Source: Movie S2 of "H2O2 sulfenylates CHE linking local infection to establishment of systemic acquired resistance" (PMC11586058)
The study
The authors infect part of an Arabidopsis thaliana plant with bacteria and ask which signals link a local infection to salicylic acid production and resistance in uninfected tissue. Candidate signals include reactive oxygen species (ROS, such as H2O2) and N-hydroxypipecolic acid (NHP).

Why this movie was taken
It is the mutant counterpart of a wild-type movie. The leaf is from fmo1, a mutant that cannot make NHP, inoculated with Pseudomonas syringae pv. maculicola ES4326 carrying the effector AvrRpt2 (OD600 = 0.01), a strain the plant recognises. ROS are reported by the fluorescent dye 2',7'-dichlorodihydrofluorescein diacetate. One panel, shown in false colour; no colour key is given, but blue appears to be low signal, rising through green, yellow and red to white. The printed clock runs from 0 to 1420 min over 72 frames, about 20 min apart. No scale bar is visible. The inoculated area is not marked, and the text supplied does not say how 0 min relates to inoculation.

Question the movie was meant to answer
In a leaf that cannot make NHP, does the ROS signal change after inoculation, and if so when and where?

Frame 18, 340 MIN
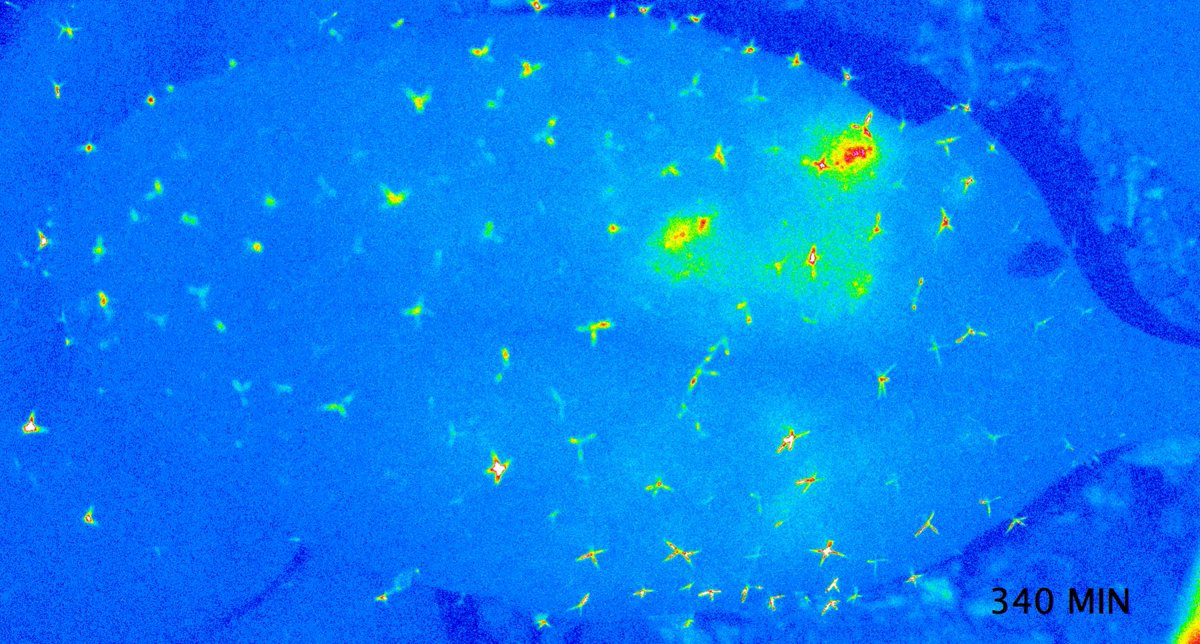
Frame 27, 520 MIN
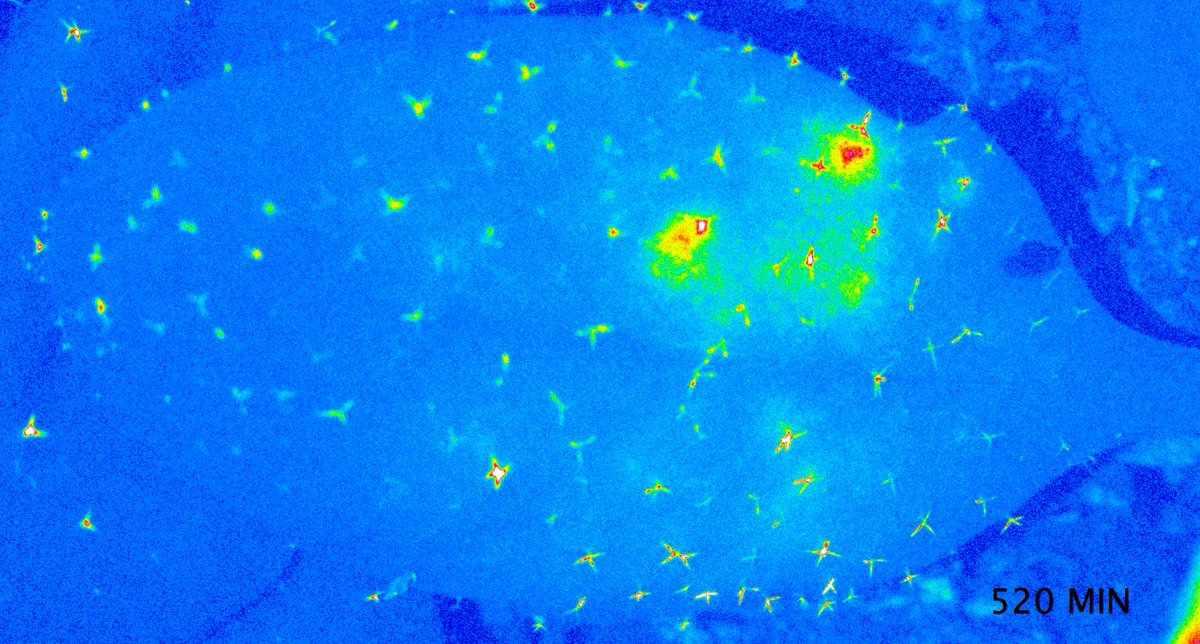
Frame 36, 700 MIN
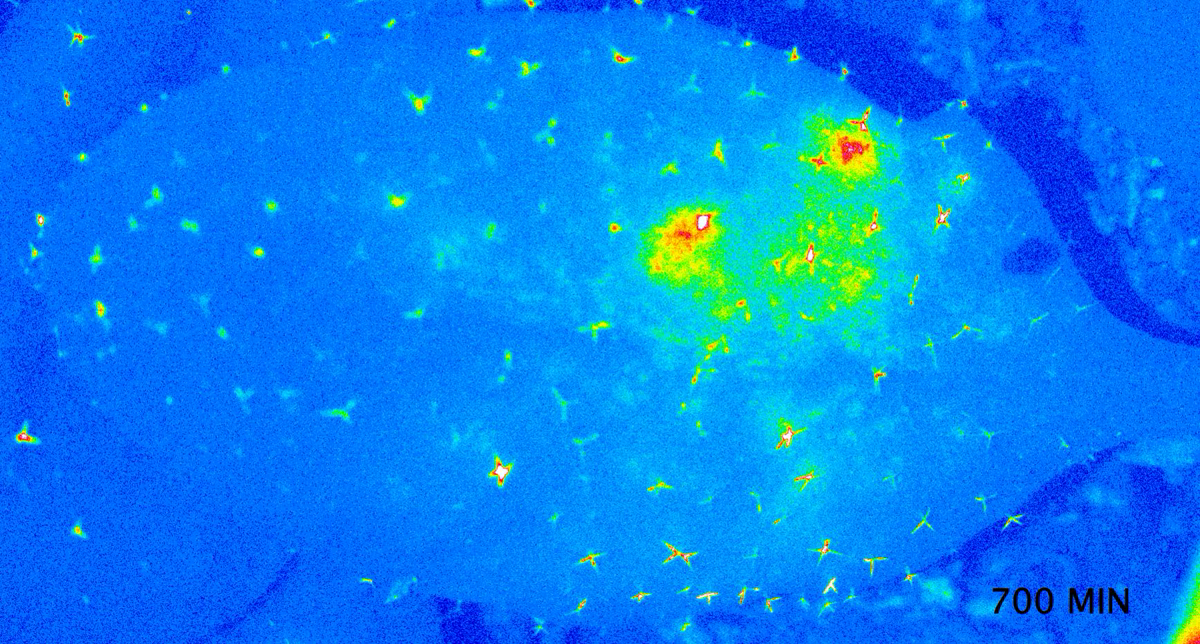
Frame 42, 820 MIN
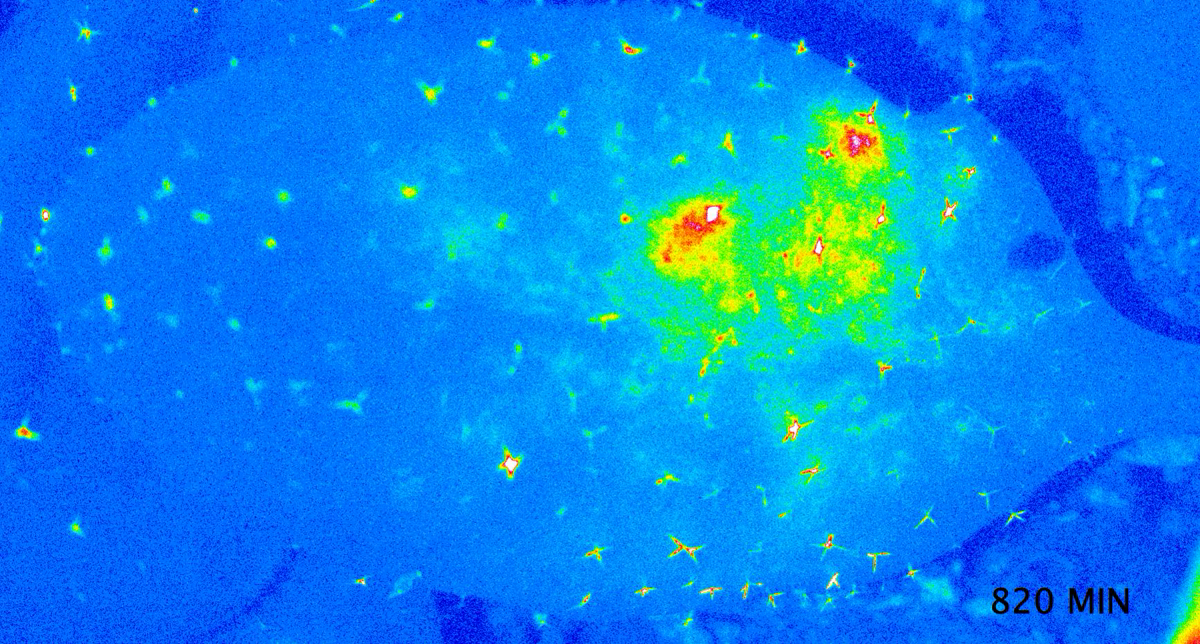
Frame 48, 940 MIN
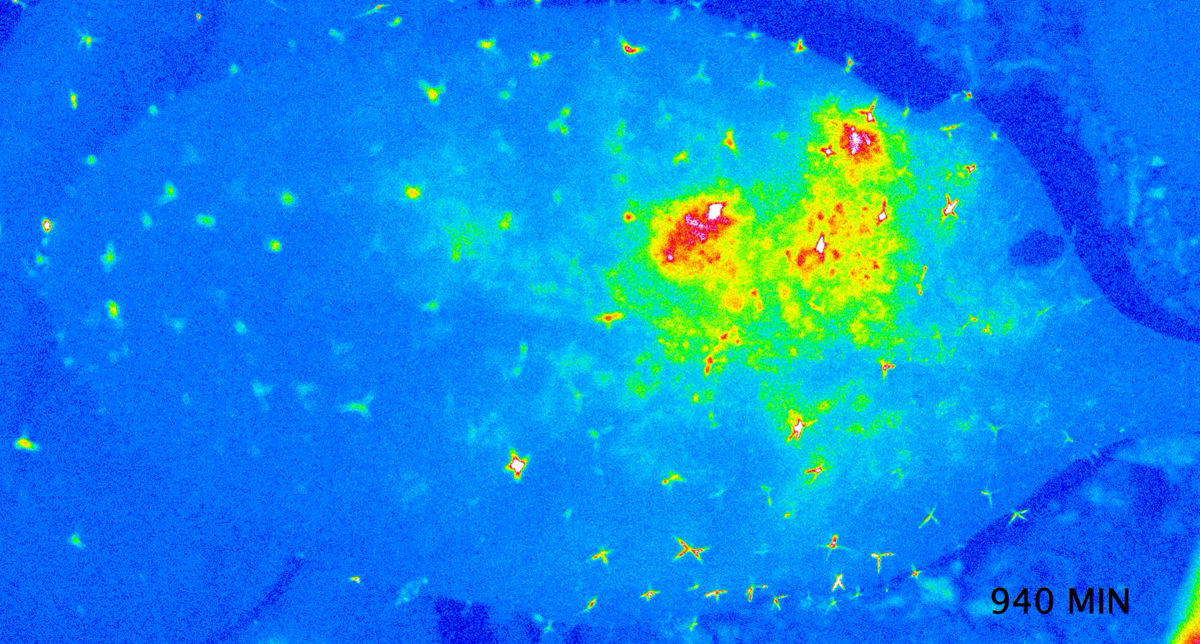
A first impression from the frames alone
Separated tissues begin the late oxidative phase within roughly the same two to three hours. Seen: after hours of little change, the central zone becomes speckled from about 580 min, the tipward patch is visible by about 600 to 640 min, and weak groups appear across the midrib by about 640 to 720 min, although a low strip lies between. The authors' wild-type leaf was noted to rise at a similar clock time. Inference: a common timer such as bacterial growth to a threshold, a transcription-dependent defence phase, circadian or lighting state, or a fast signal independent of NHP could set the onset better than slow cell-to-cell spread.

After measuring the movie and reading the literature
Local patches brighten together; neighbour half mostly later
In one infected leaf that cannot make the immune signal NHP, most of the apparently inoculated half begins a second rise in oxidative dye signal about 8 to 11 hours in, while most of the tissue beyond the midrib begins later, the farther the later.

The reader proposed that separated tissues in this NHP-deficient leaf enter a late oxidative phase nearly together, which would favour a common timer over slow spread. What is missing comes first: there is one leaf per genotype, no mock movie, no raw intensities and no marked inoculation area, so the cause was not tested.

Within the upper half the timing claim holds for most tissue. Of 247 tiles outside the cores, 156 begin the rise at 460-660 min and 91 begin later. All 12 tip-patch tiles are in the window. That patch is a separate focus: it starts at 480 min, while the corridor to the core waits until 580-640. The far tip stays flat, which argues against lamp or general dye change. The onset is a second phase: the central zone peaks near 200 min, dips near 400 and turns up about 490-540, and one core climbs throughout. A weak distance trend within the half (rho 0.38-0.53) means some spread is mixed in.

Beyond the midrib the claim mostly fails. Only 34 of 110 tiles start by 660 min; 76 start later. The strip between is not silent and rises from 480-520 min. Fixed thresholds gave a steep outward front (rho 0.85-0.90), but weak signals cross thresholds late. Scaled to its own late rise, tissue still follows distance (rho 0.59-0.69), yet the lag is only about 160 min over 120 px. Fitted kinks near the midrib are not staggered, and the five clearest foci there start at 520-580 min. Leaked inoculum could explain those.

Wild type shows the contrast more cleanly: 51 of 72 inoculated-half tiles start at 460-700 min, against 4 of 41 near the midrib and 0 of 3 just beyond; opposite-half zones wait until 1120-1200 min. In rbohD the core steepens from 420 min and its surroundings from 620-740, with the tested opposite spot flat.

Fig. 4D suggests the upper half is the inoculated one (inference). Tissue inoculated at one moment should respond at similar times, so no circadian or long-range signal is needed; time-of-day effects, known for cell death with this strain, remain untested.

The paper reports local then neighbouring ROS in both genotypes, and its Fig. S7 shows local H2O2 already raised at 4 hpi. Two-phase oxidation after Pseudomonas is known. What is added is regional timing in one leaf; the apparent early crossing in fmo1 is a lead only.

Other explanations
1. One leaf-wide timer (circadian, light) or fast leaf-wide signal. For: near-midrib kinks at 510-530 min, five across-midrib foci at 520-580 min, small amplitude-free lag. Against: far tip flat; 76 of 110 lower tiles late; wild-type opposite half silent to about 1120-1200 min. About 0.1 as sole cause; a time-of-day effect on the local half is untested.
2. Some inoculum leaked across the midrib. For: early near-midrib foci, and an early 0-200 min rise in the lower half. Against: lateness grows outward. About 0.35 for the near-midrib foci only; compatible with (a).
3. Glare from bright tissue. For: rise falls smoothly with distance (5.3 to 0.4 units by 640 min). Against: texture and foci above the null; pure glare would give no amplitude-free lag, yet about 160 min is seen. 0.1 as main cause.
4. Lamp or general dye oxidation: far tip flat, no mock to settle it. 0.03.
5. Slow spread from the cores explains everything: the tip patch precedes its corridor by 100-160 min. 0.05; partial spread within the half remains likely.

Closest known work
Nearest: PMC11586058 (opened), this movie; local-then-systemic ROS is reported, without regional onsets. PMC10402168 (opened), its preprint, same order in WT and ald1. PMC10069903 (opened): two-phase cytosolic oxidation after Pseudomonas at about 1 h and 4-6 h, largely RBOHD-independent; leaf discs, no AvrRpt2, no spatial timing. PMC12452835 (opened): same strain, cell death stronger in the subjective morning; no dye map in passages read. PMC3859648 (opened): SA from 6 hpi with AvrRpm1, static H2O2 localisation. PMC13491305 (opened): review of spatial immune signals. Left as new: only the tile-level timing within one fmo1 leaf and the separate tip focus.

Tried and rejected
My first claim of a 10-h wave (3.3-4.4 min/px) rested on fixed thresholds; the amplitude-free test cut it to about 160 min over 120 px, so I withdrew it. Hinge fits showed no trend but often hit the search limit. Times to a fraction of the rise at 1020 or 780 min depend on later growth; one gave a negative distance trend (rho -0.28 for 10% of rise at 1020 min), and focus t50 gave none (rho -0.11, p 0.28). Of 164 automatic foci many were trichomes or noise; only strong ones were used against a far-tip null. The main palette did not fit wild type, so a colour score was used; wild-type traces before about 200 min are motion-affected. One script failed.

